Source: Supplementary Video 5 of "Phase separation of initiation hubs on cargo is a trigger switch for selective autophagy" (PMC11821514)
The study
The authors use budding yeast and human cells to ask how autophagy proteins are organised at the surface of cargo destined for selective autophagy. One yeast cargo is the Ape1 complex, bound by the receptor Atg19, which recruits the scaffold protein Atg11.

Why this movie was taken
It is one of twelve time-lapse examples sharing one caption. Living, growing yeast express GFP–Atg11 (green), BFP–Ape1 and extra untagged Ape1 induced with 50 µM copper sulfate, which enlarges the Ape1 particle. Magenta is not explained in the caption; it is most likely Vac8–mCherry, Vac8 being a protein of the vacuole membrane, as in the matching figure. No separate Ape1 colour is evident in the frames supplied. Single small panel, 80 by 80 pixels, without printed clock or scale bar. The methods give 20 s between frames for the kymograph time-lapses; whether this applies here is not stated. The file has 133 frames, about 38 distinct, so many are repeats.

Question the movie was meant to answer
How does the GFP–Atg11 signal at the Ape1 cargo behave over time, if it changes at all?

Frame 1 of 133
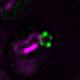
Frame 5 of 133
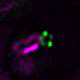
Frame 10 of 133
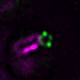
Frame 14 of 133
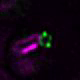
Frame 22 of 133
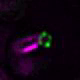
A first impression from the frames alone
Atg11 evens out from two dominant clusters to four similar patches, the reverse of coarsening. Seen: Atg11 begins mostly in two bright clusters on opposite sides of the cargo (frames 1-15), becomes a more even ring from about frame 74, and from 91 sits in four well-spaced patches of similar strength. The patches never merge into one site. Inference: condensed patches that ripen freely on a fluid receptor layer would be expected to become fewer and larger, so redistribution toward more, similar patches suggests that something limits patch size or pins the sites, such as saturating receptor clusters, bound partners, or active turnover (for example kinase activity). Uniform bleaching would lower every patch by the same fraction and cannot by itself raise the outer patch relative to the far cluster. Slow tilt or focus drift remains a real alternative.

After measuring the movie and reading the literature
Atg11 ring evens out; cause stays open
In one yeast cell of five examined, four patches of a scaffold protein around a cargo particle go from very unequal to similar brightness within about a minute, but the particle also turns in that time, so a single flat image series cannot show whether the protein moved between patches.

The test that would decide this, volume imaging of each patch over time, cannot be run on these single-section movies. What follows is one cell out of five examined, and its cause stays open.

Atg11 forms a ring of patches on a cargo particle resting against the vacuole. The first reader saw two dominant patches give way to four similar ones and read this as the reverse of coarsening. The change in contrast is real: over about 62 s, variation around the rim falls from 0.60 to 0.35. The two bright patches lose half their signal (182 to 93, 189 to 83), while the two dim ones rise (71 to 90, 66 to 77) although the ring as a whole fades to 0.72. Bleaching predicts no such fall, whatever black level is assumed from 0 to 20. But 'two become four' is wrong: all four patches are present at the start.

Meanwhile the particle turns. Both bright patches swing about 25-30 degrees together, and the section through the vacuole changes shape. Fixed patches on a turning, tilting sphere reproduce the data as well as patches allowed to change (R2 0.84 against 0.83). In-plane turning is seen; tilt is inferred.

Several results count against tilt. The model fits simulated redistribution just as well. Once in-plane turning is removed, the pattern still matches its start at mid-movie (0.88-0.89), and falls to about 0.5 only later. Evening follows movement only weakly once slow trends are removed (r -0.3 to -0.5). The spacing between the bright patches shrinks by one measure but not by another. I therefore lowered tilt from 0.6 to about 0.5, with true exchange about 0.3 and a mixture about 0.15.

No other cell examined does this (0 of 4). In Videos 1 and 11 rim variation rises (0.56 to 0.77; 0.63 to 1.04), and in the cropped Videos 4 and 8 the brightest pixels gain share (0.51 to 0.61; 0.43 to 0.57). Those crops drift, so they are weak evidence. Video 6 is this same cell.

The paper already states that these clusters change size and shape and uses this cell as a 'fission' example. Several clusters are the usual state in growing cells, with fewer on rapamycin, so four patches lasting a minute contradicts nothing. A reviewer objected that the changes cannot be told from moving clusters, and the authors dropped the fission and fusion claim for the videos. Kinase activity, receptor saturation and limits on patch size are untested here. I class it as most likely a viewing effect, not proven.

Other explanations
1. Real transfer of Atg11 between patches: about 0.3. For: vacuole-side and outer patches rise in absolute terms; FRAP shows exchange over tens of seconds; evening tracks movement only weakly. Against: 0 of 4 other cells even out, and exchange at steady state need not equalise patches. Not separable from tilt here.

2. Mixture of turning and modest real changes in patch size: about 0.15. For: the authors mark a 'fission' shoulder on the top patch of this cell at 16-18 s. Against: the top peak swings from 260 to 277 degrees at that moment.

3. An active limit on patch size, kinase turnover or reverse ripening (first reader): untested, a sub-case of 1, about 0.05. Lack of coarsening in 62 s is no test, since in vitro Atg11 droplets took hundreds of seconds to round up after touching.

4. Bleaching, clipping, saturation or blur alone: below 0.05.

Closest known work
Nearest: PMC11821514 (source paper, opened by passages). Same cell and data; reports that clusters move and change size. Left over: only the measured evening of the whole ring, in 1 cell, cause unknown.
PMC12674472 (authors' commentary, opened): clusters surround Ape1 and merge at the vacuole on induction; nothing on evening.
PMC8664900 (opened by passages): Vac8 and clustered Atg11 at the vacuole; no patch-to-patch dynamics in the passages read.
PMC11574277 (opened by passages): OPTN redistributes on mitochondria after membrane contact; a different protein and a visible contact event.
PMC12548355, PMC13643503, PMC8217494, PMC7360362: seen only as search results; condensates that resist coarsening in other systems.

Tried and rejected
Bleaching with or without a black-level offset (predicts CV 0.60-0.64, not 0.35). Saturation and pure blur. In-plane turning alone (R2 0.72, no CV change). The rigid-turning fit as proof of tilt (fits synthetic exchange equally well). Shrinking patch spacing as evidence for tilt (not robust). My earlier use of the early fall in pattern correlation as evidence of stable tilted patches (explained by in-plane turning). Video 6 as a replicate (same cell). Mis-detections left out: late spacing points and Video 11 point 24, which inflated its late CV to 1.20 (1.04 without it).

